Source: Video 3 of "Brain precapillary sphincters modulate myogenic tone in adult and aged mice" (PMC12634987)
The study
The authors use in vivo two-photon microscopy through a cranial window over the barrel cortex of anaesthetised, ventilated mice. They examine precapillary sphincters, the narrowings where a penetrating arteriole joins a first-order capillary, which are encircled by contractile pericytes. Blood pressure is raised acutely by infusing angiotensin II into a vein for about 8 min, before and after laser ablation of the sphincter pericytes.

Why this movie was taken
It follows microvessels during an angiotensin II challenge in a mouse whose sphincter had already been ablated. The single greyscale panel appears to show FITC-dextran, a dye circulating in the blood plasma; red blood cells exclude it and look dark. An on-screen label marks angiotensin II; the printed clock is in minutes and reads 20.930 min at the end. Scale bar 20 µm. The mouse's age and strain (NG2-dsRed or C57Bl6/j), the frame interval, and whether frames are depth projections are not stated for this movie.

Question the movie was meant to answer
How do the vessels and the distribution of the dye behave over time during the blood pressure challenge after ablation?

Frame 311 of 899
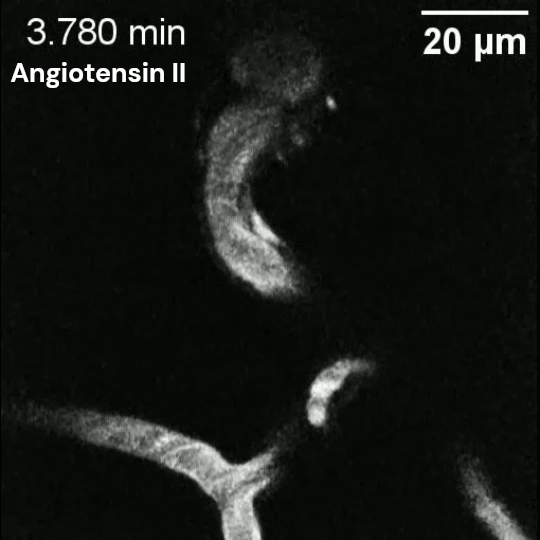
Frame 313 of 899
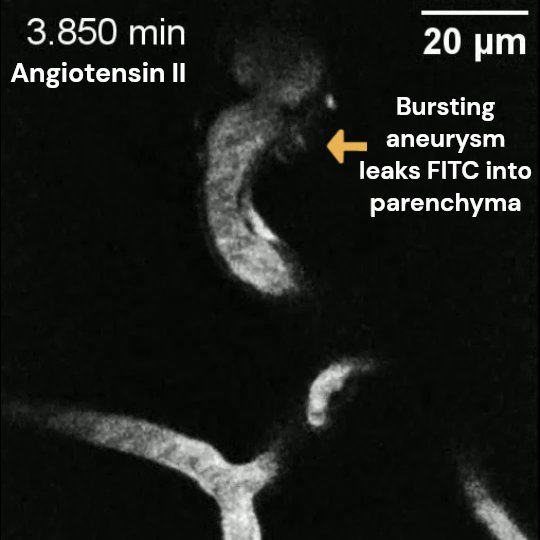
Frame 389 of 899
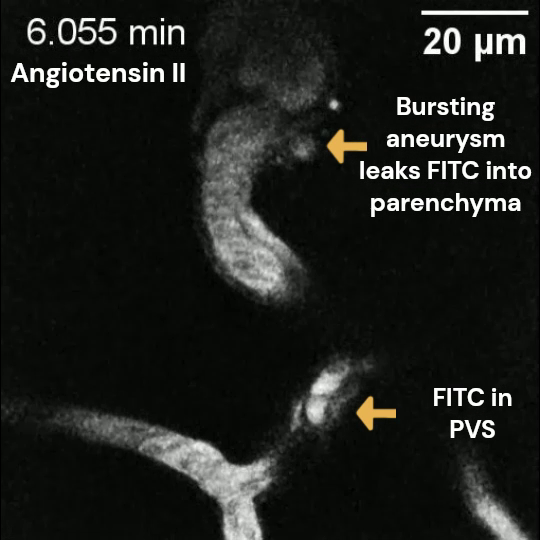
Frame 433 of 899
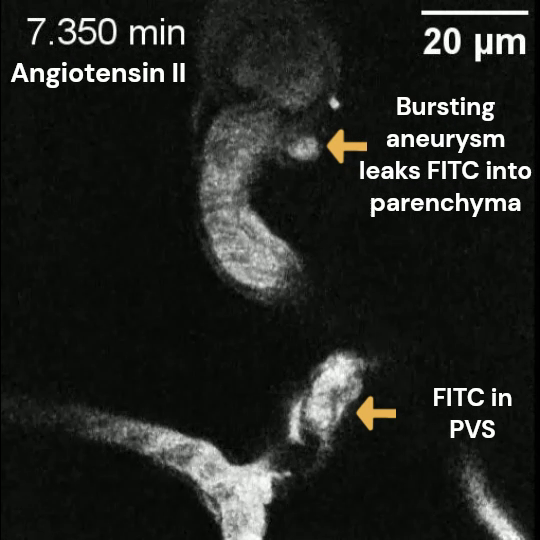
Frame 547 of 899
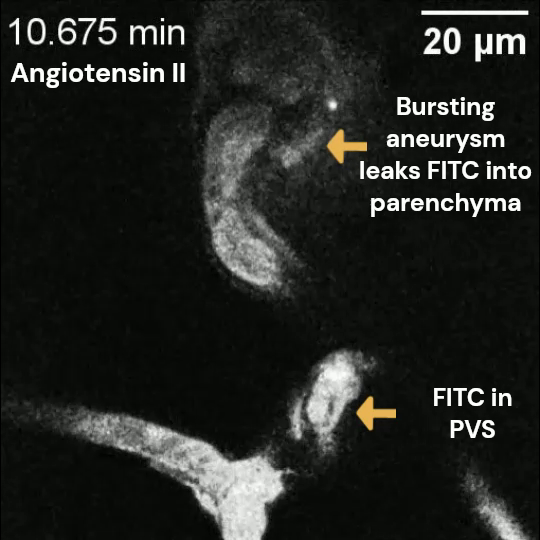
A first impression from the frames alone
A microaneurysm-like pouch fills, becomes brighter than the neighbouring lumen, lengthens and abruptly empties. Frames show granular signal fading to a smear, rounding into a bleb by about 6-7 min, lengthening by about 9 min, then dimming as haze appears beside it. Before collapse the bleb looks brighter than the adjacent capillary. Red cells dilute FITC signal in flowing blood, so this may mean the pouch holds red-cell-free, poorly exchanged plasma (inference). Growth over minutes under load suggests creeping wall failure, not an instant tear. A capillary-scale aneurysm followed from swelling to emptying would be unusual to capture.

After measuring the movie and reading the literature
Leaked dye pocket fills, dims, hazes nearby tissue
In one laser-injured mouse brain capillary, a small pocket of blood dye beside the vessel filled for about four minutes as angiotensin was given, then lost a quarter of its brightness in about three seconds as dye began to haze the tissue; it is more likely leaked plasma outside the vessel than a ballooning vessel wall, but the movie cannot settle this.

The tests that would settle this cannot be run: there is no photobleaching, depth stack through the event, wall marker or pressure trace. Everything below is one pocket in one vessel of one mouse.

The event is real. Beside a capillary whose sphincter had been laser-ablated, faint granules fade, then from about 5 min a pocket appears and grows from 5 to 34 µm² between 6 and 9 min, reaching 1.5 times the brightness of adjacent lumen. At 9.1 min it loses a quarter of its brightness within about 3 s, the largest of 358 steps. Haze then builds beside it and appears later at greater distance. Lumen, downstream dye and a fixed bright spot do not step with it, so gain or global focus is not the cause. But it does not empty abruptly: the outline is unchanged at the step, the pocket fades over two minutes, and it partly refills after 14.5 min.

Is it an aneurysm? The authors' movie says so. Their supplement shows dye already leaked at this wound after ablation, and a crescent of leaked dye along the wall. That crescent is 1.6 times brighter than the lumen at baseline, so being brighter than blood does not mark an aneurysm. Dye also reached downstream perivascular space over three minutes before the supposed burst. I put an extravascular pocket at about 60%.

Several measurements cut against that. The gap between lumen and pocket brightens first, as a neck would, and the pocket leads the downstream dye by up to a minute. My idea that pocket and crescent share one compartment mostly failed: they clearly moved together in one of seven epochs and oppositely in five. Low flicker, expected of plasma without red cells, held in two of four brightness-matched bins, and a stagnant sac would show it too. An aneurysm or pseudoaneurysm keeps about 30%.

That an outer boundary failed at 9.1 min is inference, about 30%. Haze hardly rises in the dimming frame itself, and the vessel narrows around then, so reshaping out of plane or drainage could contribute to the step.

Of the source figures, I opened Figs 1 to 5 and Supplementary Fig. 1; only Supplementary Fig. 1b shows this experiment. The paper labels the leak and discards such data as an ablation complication. Wall damage with leakage is a known pitfall of pericyte ablation, and laser-ruptured arterioles bleed much faster. What is left as new is a measured sequence in one vessel, and a reason to doubt its on-screen label.

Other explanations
A. Microaneurysm or pseudoaneurysm joined to the lumen (authors' label; first reader), about 30%. For: rounded, sharp, growing; gap brightens first; pocket leads downstream dye; abrupt partial loss with haze. Against: leaked dye at the wound before loading; bright leaked crescent; outline does not collapse; later refill. A pseudoaneurysm (leak held by tissue) overlaps with the preferred reading.
B. Local axial shift or reshaping of the pocket out of the plane as the main cause of the 3 s step, about 15% for the step. For: at the step, haze rises only from 17 to 22 in the same frame while the pocket loses a quarter; vessel width changes from 8.4 to 7.8 µm between 8.8 and 9.3 min. Against: neighbours and registration are stable; haze follows outward. Does not explain the haze by itself.
C. Pressure fall or vessel narrowing draining the pocket back, about 15% for the step. For: narrowing at that time; crescent change. Against: outward haze. Pressure is unknown.
D. Clot sealing the leak and later reopening: could explain the 2 min fade and refill; untested. Bleaching: cannot give a one-frame step followed by haze.

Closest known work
Nearest: PMC12634987 (opened; source). Same event shown and labelled a bursting aneurysm; left as new are only the measured sequence (filling, dimming without shrinkage, refill) and the doubt about the aneurysm label, n = 1.
Nearest outside it: PMC9205398 (opened, passages): optical pericyte ablation can damage the wall, with immediate dye leak or microbleed; same cause, no pressure challenge or delayed escape in passages read.
PMC3197572 (opened, passages): laser-ruptured arterioles, plasma 119 µm wide within 3 s, red-cell core, bleeding limited by clotting; ours is slower and smaller, with no visible core.
PMC11406265 (opened, passages): laser capillary rupture with dye leakage; no filling pocket in passages read.
PMC12504616 (opened, passages): glia limitans as a barrier to solutes; no mechanical breach in passages read.
PMC9547063, PMC11881401, PMC4406669: search abstracts only; ablation without barrier leakage, and angiotensin microhaemorrhages over longer times.

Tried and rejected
Shared crescent-pocket compartment: largely rejected; 1 of 7 epochs is clearly positive, 5 negative. Flicker as proof of extravascular plasma: rejected as decisive; brightness-matched result mixed, replacing the unmatched comparison of a check in which known perivascular dye itself gave 0.125, close to lumen 0.137. Burst as the source of downstream perivascular dye: rejected by timing, though the pocket before bursting could be the source. Dye budget in the plane: at the step pocket -28.7 and crescent -21.6 thousand units, haze below +19.8 and rim +8.2; by 10.3 min losses 61.6 and gains 73.9. Not conserved in a single plane and not a test of release. Global focus, drift, gain and duplicated frames: rejected as cause. Blockwise step test put dimming at the bleb (z -10.4) and brightening just below (z up to 14.1), but a 36 px block average was only just outside its null (-17.8 against -15.6; 275 null steps). A bright-spot search in a check caught the overlay arrow and was not used. The angiotensin label stays to the end although Methods say about 8 min, so it was not used as a pressure record.

